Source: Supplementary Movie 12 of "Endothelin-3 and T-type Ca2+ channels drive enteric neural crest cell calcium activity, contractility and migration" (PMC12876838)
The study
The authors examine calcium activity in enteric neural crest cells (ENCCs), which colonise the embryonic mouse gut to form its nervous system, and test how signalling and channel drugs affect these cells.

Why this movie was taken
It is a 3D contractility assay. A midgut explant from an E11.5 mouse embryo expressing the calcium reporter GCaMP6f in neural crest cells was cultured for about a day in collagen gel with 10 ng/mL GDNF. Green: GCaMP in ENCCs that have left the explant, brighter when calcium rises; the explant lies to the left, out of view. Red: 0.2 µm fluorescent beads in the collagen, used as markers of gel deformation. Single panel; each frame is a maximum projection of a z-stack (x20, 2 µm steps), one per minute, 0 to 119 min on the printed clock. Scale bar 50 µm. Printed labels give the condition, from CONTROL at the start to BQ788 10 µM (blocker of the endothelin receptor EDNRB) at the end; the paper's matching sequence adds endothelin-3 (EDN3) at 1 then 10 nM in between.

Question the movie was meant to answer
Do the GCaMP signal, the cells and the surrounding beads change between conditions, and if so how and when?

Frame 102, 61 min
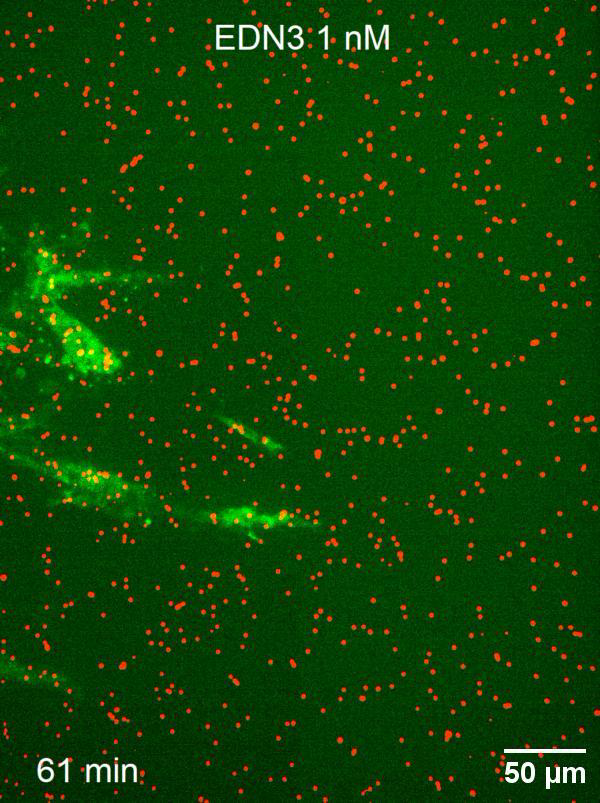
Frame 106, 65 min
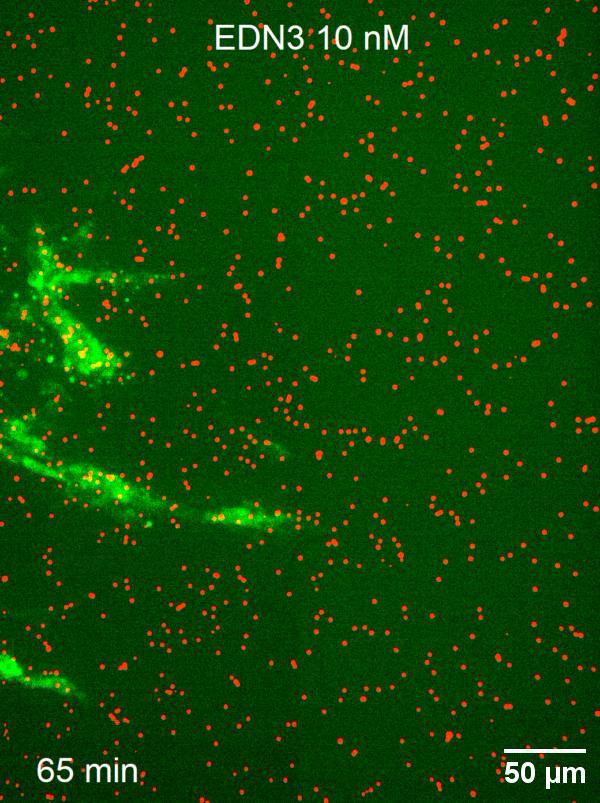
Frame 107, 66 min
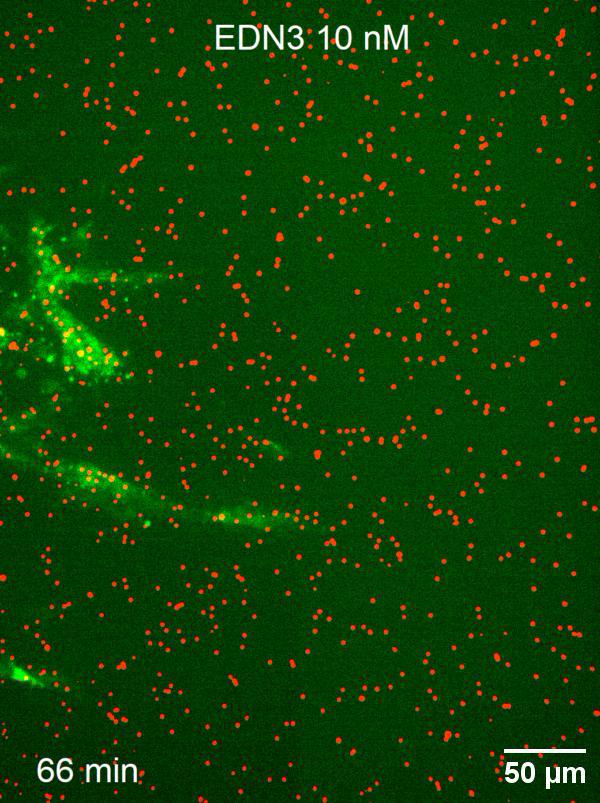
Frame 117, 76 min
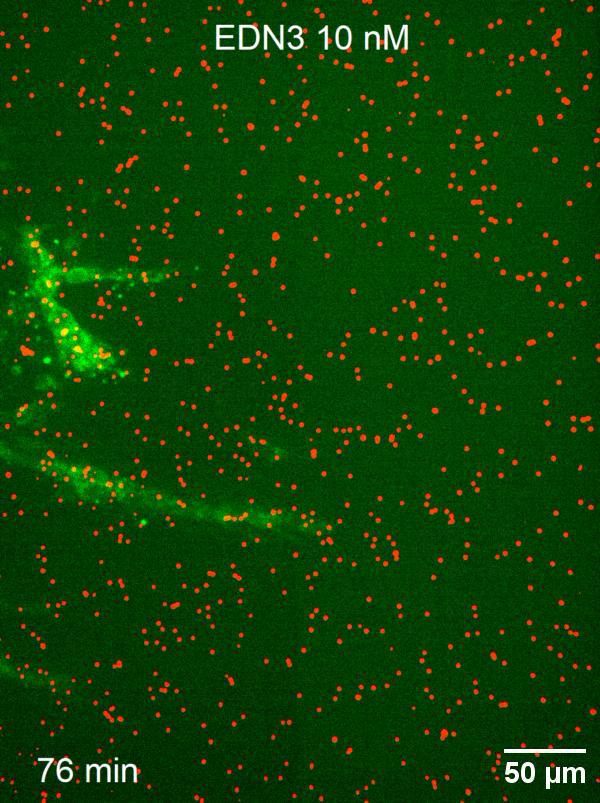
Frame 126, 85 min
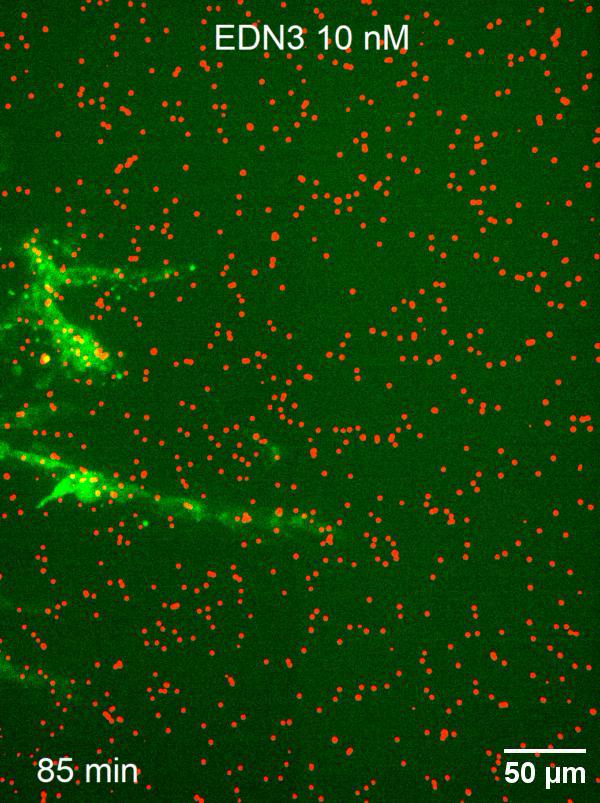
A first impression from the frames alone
The second, higher EDN3 dose tightens the gel again without a matching collective calcium rise. At 65 min only a subset of cells brightens, and most clear within a minute. Beads nevertheless move about 2.3–2.6 µm more toward the explant by 76 min, about 0.25 µm per minute against under 0.1 before. The first dose pulled fast with a calcium surge; the second pulls slowly with scattered transients. This suggests two modes of contraction, or EDNRB calcium coupling that desensitises while its contractile coupling remains. Order of dosing and cells out of view confound it.

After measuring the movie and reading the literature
Second hormone dose pulls gel with little calcium
In one movie, a second, larger dose of endothelin-3 shifted the gel toward the explant nearly as far as the first dose, although only 3 of 11 visible neural crest cell groups lit up with calcium instead of all 11; the paper already plots both signals, and why they differ is untested.

Enteric neural crest cells pulled on a collagen gel while endothelin-3 was added twice, 1 nM then 10 nM, followed by the EDNRB blocker BQ788. The reader saw the second dose move the gel again without the all-cell calcium flash of the first. The tests needed to explain this (vehicle at 65 min, 1 nM twice, 10 nM first, Rho-kinase block, faster calcium imaging) cannot be run from these movies, and two measurements below go against the proposed explanation.

What is seen, in one explant: beads shifted 2.7 µm between 64 and 76 min, at 0.26 µm/min against 0.05 before; 527 of 527 beads moved toward the explant. BQ788 reversed nearly all of the displacement and most of the compression, so drift or passive creep is unlikely. Calcium rose in 11 of 11 hand-drawn cell groups at 40 min and in 3 of 11 at 65 min. The 65-min flash covered 23% of cell pixels, above all 32 control frames (highest 20%), so it is a real but small response; the brightening at BQ788 addition (17%) stays inside the control range.

What speaks against two contraction modes: the bulk shift reaches 80% in 11 min after either dose. Compression across the field reaches 80% in 3 min after 10 nM and 10 min after 1 nM, the reverse of a slow second pull. The compression step is 30% of the first while the mean calcium rise is 21%, so by this measure force falls with calcium; only the bulk shift stays near 80%. Scattered transients do not rise on average, although medians rise slightly.

A saturated or refractory calcium response is plausible. The authors could not evoke the surge again with renewed 10 nM in 6 of 6 E12.5 samples and a check nM saturating. In Movie 3, at E11.5, 10 nM brightens a subset of cells, but 1 nM gave no surge there either. One stack per minute misses short transients, as the legend warns. So cause and mechanism remain untested.

Fig. 6b already plots both curves, and Fig. 6d gives bead speeds for nine sequences with 10 nM similar to 1 nM, though no calcium per sample. Fig. 7 draws only the calcium route to actomyosin. Outside the source, the nearest paper opened is a bead assay showing a Rho-kinase-dependent endothelin contraction in calcium-free medium in stellate cells. What is left as new is a count and a strain time course from one movie.

Verdict: observation confirmed; interpretation partly supported, its two-mode version disfavoured; mostly in the source paper.

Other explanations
1) Ordinary graded response: less calcium, less compression, the same coupling. For: 21% calcium and 30% y-strain step. Against: bulk shift is 80% of the first. About 45%; it is compatible with the main reading.
2) Calcium activity missed at 1 stack/min or located out of view. For: the authors' own warning; Movie 3 shows brief subset brightening in the first minute; small rise in median transient load. Against: mean load not raised. About 35%; untestable here.
3) Pipetting/mixing. For: each addition gives a 0.6-1 µm dip and the background falls 69 to 65 at 65-66 min. Against: the shift builds for about 13 min and BQ788 reverses it; the 65-min flash exceeds all 32 control frames and the flash at BQ788 addition does not. About 10% for the gel step, 25% as a contributor to the flash. No vehicle control.
4) Stage drift or rigid translation. For: nearly uniform shift; during 71-78 min 1.5 µm of shift comes with no further y compression. Against: y strain steps at 65-69 min; BQ788 reversal. About 10%, mainly for 71-78 min.
5) Display saturation making the contrast: rejected, it hides part of the first surge.

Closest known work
Nearest: PMC12876838 (source; opened), the same experiment and curves. Left as new: only the count (3 of 11 against 11 of 11 groups) and the strain kinetics, from one movie.
PMC8330899 (opened): bead displacement in collagen with endothelin-1 on hepatic stellate cells; slow contraction, a sustained part left in calcium-free medium and reduced by a Rho-kinase inhibitor. Same: endothelin and bead readout. Differs: cell type, ETA receptor, no sequential dosing.
PMC4397213 (opened): states that endothelin receptors A and B desensitise through GRK2; sensory neurons, no traction.
PMC5131347 (opened): EDN3 promotes enteric crest adhesion and lamellipodia with RAC and β1-integrin; no calcium or bead assay in the passages read.
PMC10027080, PMC3978029 (abstracts only): Rho-kinase calcium sensitisation in other contractile tissues.

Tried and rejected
Drift as whole cause. Duplicate or spliced frames (none). Slow second mode: the exponential fit of 10 nM displacement is unconstrained (amplitude 9.3±7.1 µm, tau 15±9 min). The 1 nM strain tau depends on the start frame (3.9 min from frame 40, 12.9 from 41), so I replaced my earlier 4 against 2 min comparison by time to 80% (10 against 3 min). More frequent transients during the second pull: not seen on means, medians slightly up. My first draft treated the 65-min flash as possibly no more than handling; the 32-frame control distribution goes against that. Two fixed boxes in a check gave negative values from uneven background and were dropped; the 11 boxes of a check are hand-drawn, fixed in place, and may hold more than one cell.

